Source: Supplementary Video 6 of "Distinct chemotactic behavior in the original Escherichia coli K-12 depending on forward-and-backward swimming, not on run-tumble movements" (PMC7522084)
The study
The authors compare the original K-12 strain ATCC10798 with the K-12 derivative W3110, a wild type for chemotaxis. They examine swimming, flagellar filament shape, motor rotation and spreading in soft agar.

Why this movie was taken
It belongs to the real-time imaging of filament structure and rotation in cells stuck to glass. The text places it with the W3110 strain. Cells are labelled with biotin-NHS-ester and Cy3-streptavidin to make the flagellar filaments fluorescent, and are held on poly-L-lysine/BSA-treated glass so that filaments can still rotate freely. Imaging is by total internal reflection fluorescence microscopy (TIRFM), in which labelled material lights up when it enters the thin illuminated layer next to the glass. Single greyscale panel; the methods give 2.5 ms between images, and the printed clock runs from 0.00 to 0.25 s. Scale bar 2 µm.

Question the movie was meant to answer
How do the shape and motion of the labelled filaments behave over time in an attached cell, and does either change during the recording?

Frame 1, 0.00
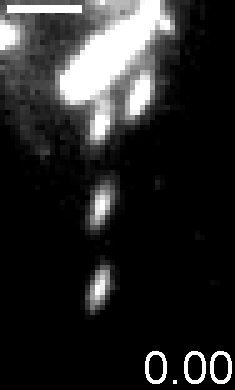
This is an *E. coli* cell held on glass with its flagella still free to turn. Each flagellum is a rotary motor in the envelope, driven by inward ion flow (protons in *E. coli*), joined by a flexible hook to a long helical filament of flagellin. From other work, counterclockwise rotation lets left-handed normal filaments bundle and push the cell, while a switch to clockwise, promoted by phosphorylated CheY, can twist a filament into right-handed semicoiled or curly forms with a shorter pitch. The experiment asks whether rotation and helical form hold or change over a quarter of a second.

The cell body is saturated because the amine-reactive biotin also labels surface proteins. From near its lower pole a filament, or a tight bundle, extends several micrometres. TIRFM lights only the part of each helical turn closest to the glass, so the filament appears as three separate, similarly slanted segments. Their spacing of roughly 2.2 µm is one helical pitch and fits the normal form; the slant alone cannot give handedness without knowing the image orientation. Another bright segment beside the body is probably part of a second filament. The regular, nearly straight row suggests an extended helix, but one frame cannot show whether, or in which direction, its motor is turning.

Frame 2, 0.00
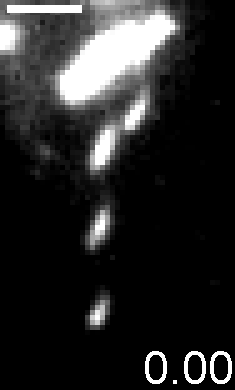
The motor is turning this filament, and the rotation shows as a helical wave running away from the cell. All three near-glass segments have moved outward together by about 0.6 µm, a little over a quarter of a pitch, while the attached body keeps its lower pole in place. Their spacing is still about 2.2 µm, so the helix is rotating as a unit, neither sliding bodily outward nor changing form. The last segment has shortened, probably because that turn is running off the filament tip.

A left-handed normal filament makes an outward wave when its motor runs counterclockwise, the direction that would push a free cell. If these images are 2.5 ms apart, the speed is roughly 100 turns per second; a larger backward step between images is not yet excluded.

The segment beside the body also moved outward and now nearly meets the main row, probably a second filament rotating alongside. The faint link to the lower pole has gone, so my earlier placing of the filament's origin there is uncertain.

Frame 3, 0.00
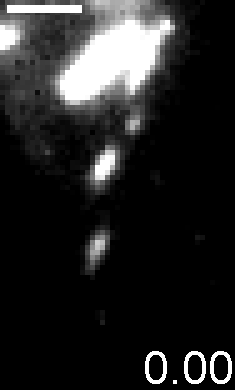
The motor keeps driving the same outward wave, with no sign of slowing, reversal or a change of helical form. The two clear near-glass segments of the main filament have moved a further 0.5 µm or so, again about a quarter of a pitch, and remain roughly 2.2 µm apart. At 2.5 ms per image this is still close to 100 turns per second. A backward step of three-quarters of a pitch would need about 300, so steady outward rotation remains the simpler reading. The outermost segment has almost vanished, supporting the idea that this turn ran off the filament tip.

Beside the body, the segment near the main row has also shifted outward and dimmed to a spot, while a bright new segment has appeared against the flank. They lie about 1.7 to 1.8 µm apart, a little under one normal pitch, and the outer one is cut short. They are therefore probably successive turns of the same second filament, the leading turn running off its tip as the next comes down to the glass. Where this filament leaves the cell is unclear because it merges with the saturated body.

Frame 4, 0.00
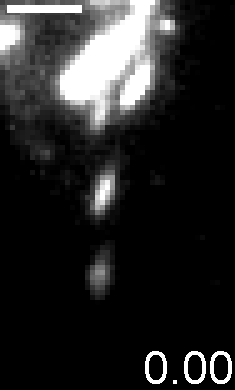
The motor has carried the main filament through most of a turn since the first image, still with no reversal or change of form. Both clear near-glass segments have moved outward by another 0.65 µm or so, about 0.3 of a pitch, and remain about 2.2 µm apart. At 2.5 ms per image this is roughly 115 to 120 turns per second, close enough to the earlier estimate that a real speed-up cannot be claimed.

A new segment has emerged at the cell's lower pole, about one pitch behind the next turn. It fits the following turn of the same helix coming down to the glass, and revives my first idea that this filament leaves the cell near that pole. The outermost trace has gone, as expected if that turn passed the tip.

Beside the body, the flank segment has advanced and separated from the body, while the spot beyond it has vanished. This supports a second filament rotating outward, though its pitch and attachment remain unresolved.

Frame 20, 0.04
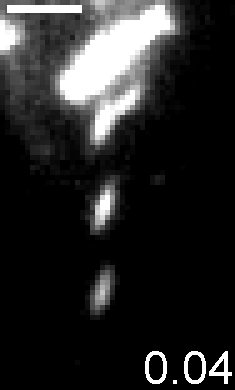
After about 40 ms, or roughly five turns, the motor is still driving the same outward wave, and the filament has kept its form. The near-glass segments remain about 2.2 µm apart in the same straight row, so five turns of load have not pushed the helix from normal into a semicoiled or curly state. The wave now covers one pitch in about three images, roughly 130 turns per second at 2.5 ms each. That is somewhat above my earlier 100 to 120, though such coarse sampling cannot establish a real acceleration. No switch to clockwise is visible.

Beside the body, the flank segment now joins the segment at the lower pole in one bent band, but this is a passing meeting of two waves. The flank wave repeats about every 3.7 images, near 110 turns per second, so the two filaments turn at different rates and are probably not wound together as one bundle. The bright extension at the far pole comes and goes once per flank turn, so it is probably an earlier turn of the flank filament rather than body movement.

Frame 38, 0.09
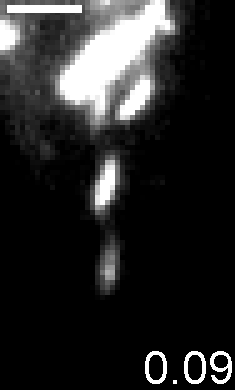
Over roughly another 45 to 50 ms, about six turns, the motor has kept its direction and the filament its form. The wave still runs outward at about one pitch per three images, roughly 130 turns per second. The near-glass segments stay about 2.1 to 2.2 µm apart in a straight row. This argues against a lasting switch to clockwise or a polymorphic change. Between about 0.065 and 0.085 s the whole distal row dimmed to less than half and then recovered without the wave being interrupted, so the filament probably rose a little and settled back toward the glass while its motor ran on.

The flank filament also turns outward without a break. A bright piece near the far pole moves along the flank as the segment ahead of it fades, and the two lie about one pitch apart. It still runs at about 110 turns per second, some 15% slower than the main filament, and has fallen behind it by about two turns since the start. The two waves look in phase only at moments when they happen to coincide. This drift shows that their rotation is not locked together, as expected for filaments driven by separate motors and not wound into a bundle.

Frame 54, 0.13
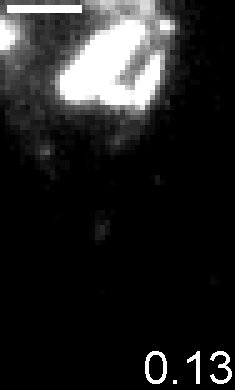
The main filament has broken off its steady rotation, most simply because its motor switched to clockwise. The outward wave continued to about 0.105 s, then stood almost still for about 10 ms, with the turns slightly farther apart at 2.4 to 2.5 µm. The turns then ran back toward the cell by about 1.6 µm over four images, roughly three-quarters of a turn, now about 2.0 µm apart. They dimmed as they went, until only one weak patch remains. The flank filament and body stay bright, so bleaching is unlikely; the distal filament has risen from the glass.

An inward wave is what a left-handed normal helix would make under clockwise rotation. A forward step of about 0.8 pitch per image would imply over 300 turns per second, which is less likely. A bright bridge has also appeared from the lower pole to the flank filament, probably the main filament's base bending sideways under the reversed torque. No semicoiled or curly shape is resolved.

The flank segments kept advancing outward at about 110 turns per second through this stall and reversal. That filament probably still turns counterclockwise, so only one of the two motors has visibly changed.

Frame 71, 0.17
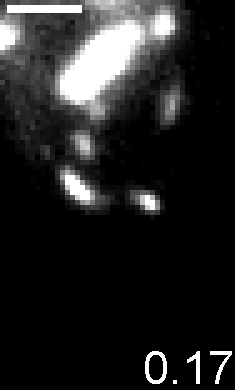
The main filament is changing helical form, apparently from the base outward. From about 0.13 to 0.145 s only a strongly bent basal piece lay near the glass; from about 0.15 s, segments with the opposite slant appeared. Nearest the lower pole the turns are now 1.1 to 1.2 µm apart, half the former pitch, while the most distal segment lies about 2 µm from its neighbour and off their line. Together these fit a left-handed normal helix converted near its base to a right-handed semicoiled or curly one. Other work describes the semicoiled form likewise growing from the base while the distal part stays normal and set at an angle (PMC8291660). The distal segment may be such a part, though its form is unresolved. Overlapping normal filaments could mimic the spacing, but not easily the slant.

The new segments barely moved for about 12 ms, then the compact turns began moving outward by 0.1 to 0.3 µm per image, very roughly 80 turns per second. This does not imply a return to counterclockwise: a right-handed helix turning clockwise also sends its wave outward.

The flank filament turned on until about 0.145 s, then stalled. It swung about 0.7 µm away from the body, its wave slipped inward by about a third of a turn, and it has just begun moving outward again. Its slant and roughly 2 µm spacing are unchanged, so it paused or briefly reversed without converting.

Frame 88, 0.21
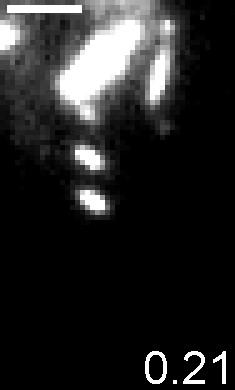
The filament off the lower pole has completed and held its short-pitch form for about 40 ms, so the conversion was no brief distortion. The isolated distal segment drew in and fused with the row's last turn by about 0.19 s, so it was most simply the distal part of this same filament joining the new helix. Two to three near-glass turns now form a straight row, about 1.1 to 1.2 µm apart, keeping the slant opposite to the flank filament's. Their tilt of about 54° from the row's axis matches the semicoiled form measured elsewhere (pitch 1.1 µm, pitch angle 55°; PMC8291660), which favours semicoiled over curly, though pixel size leaves this tentative.

The wave advances about 0.1 to 0.3 µm per image, averaging roughly 80 turns per second, and slows at the same point of each turn, perhaps from glass contact or a bent hook. Outward travel in a right-handed helix still implies clockwise rotation, with no return to normal.

The flank filament did not turn steadily. It stood almost still from about 0.18 to 0.205 s, keeping its 2.2 µm spacing and slant, then resumed outward and made about one turn in 10 ms. It probably remains normal and restarted counterclockwise; whether its motor paused or the filament stuck to the glass cannot be told.

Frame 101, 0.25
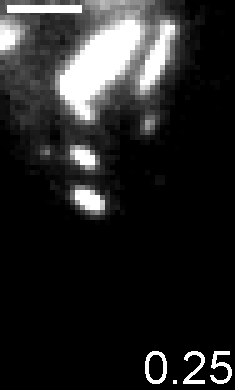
The converted filament has kept its short-pitch form to the end of the recording, but its rotation has come almost to a stop. It turned outward at about 80 turns per second until roughly 0.24 s, then halted within an image or two. Its near-glass turns are still about 1.1 to 1.2 µm apart and slanted opposite to the flank filament, yet over the last three image steps they have shifted by no more than about 0.05 µm, under about 5 turns per second. It halted at the same point of the turn where each earlier turn had slowed, which makes dragging on the glass or a strained hook plausible; a pause of the motor itself fits too. A nearly full turn per image would imply about 400 per second, which is unlikely. So the motor's direction can no longer be read, though the filament has not returned to normal.

The flank filament advances in a stop-and-go way. Its turns, about 2.1 µm apart, moved outward, rested for about 10 ms near 0.225 s, then moved outward again by about a turn. Over the whole interval this averages roughly 45 turns per second, well below its early rate. Its form and wave direction still fit a normal filament driven counterclockwise. The two filaments therefore end with different forms and different motion on one cell.

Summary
Each *E. coli* motor turns a helical flagellar filament through a flexible hook, and rotation appears near the glass as a travelling helical wave. From 0.00 to about 0.105 s the main filament kept a pitch near 2.2 µm, fitting the normal form, and sent its wave outward, probably under counterclockwise rotation. It made about 14 turns over 44 images, roughly 127 per second, with a dimming around 0.065 to 0.085 s but no interruption. A second, flank filament turned outward too, at about 110 per second.

The main wave then stood nearly still for about 10 ms, ran inward by about three-quarters of a turn and disappeared by 0.13 s, probably because the motor reversed and the filament lifted. A bent basal piece came next, then oppositely slanted segments from 0.15 s. By 0.17 s a short-pitch row was growing from the lower pole, its turns about 1.1 µm apart, and the outlying distal segment joined it by 0.19 s: most simply a normal helix converted to semicoiled from base to tip. Its wave ran outward at roughly 80 turns per second, then nearly stopped in the last four images. The flank filament kept its normal form, but it stalled at about 0.145 s, slipped back a third of a turn, and afterwards turned only in bursts.

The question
Both shape and motion changed, but the movie answers only partly. It clearly shows a steadily rotating, long-pitch filament row (0.00 to 0.10), a stall and brief reversal of its wave (about 0.11 to 0.13), and a shorter-pitch row with opposite slant (0.17 to 0.25). The flank filament shared the interruption of motion, about 40 ms later, but not the change of form.

The conversion is only partly seen: much of the filament was out of the illuminated layer from 0.13 to 0.15 s, so continuity between the two rows is inferred. Clockwise rotation and right-handedness are also inferred, from wave direction, relative slant and known filament forms. One cell cannot show how typical this is of W3110.

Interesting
First, the main wave stalled for about 10 ms before reversing and again at the end. The motor may pause at a switch, or the hook and filament may be unwinding or dragging on the glass. A companion recording (Supplementary Video 7) shows a curly filament standing still for about 30 ms before it returns to normal, so a stall at a switch is not unique to this cell. The final stall came at the point where every short-pitch turn slowed, which favours drag or a strained hook there. Confidence in the stalls is high, in the cause low. Longer, faster imaging, compared with beads on hooks lacking filaments, would separate motor from filament.

Second, the short-pitch filament turned about a third slower than the normal one. Published drag estimates at equal torque give 94 against 150 turns per second for semicoiled and normal filaments (PMC8291660), nearly the same ratio as here. Its larger radius may therefore explain the slowing without a weaker motor. Confidence is moderate. Speeds could be compared in clockwise-locked mutants and with filaments farther from the glass.

Third, the two filaments turned at different rates from the start, so they were not mechanically locked, yet the flank filament faltered about 40 ms after the main one switched. In other work, motors on one cell switch together with sub-second lags set by diffusing CheY-P (PMC7696710). A shared CheY-P rise could have reversed one motor and only paused or briefly reversed the other; contact with the glass or with the converting filament is an alternative. Confidence is low from one event. Tracking many switches in cells with well-separated filaments, with and without CheY, would test this.

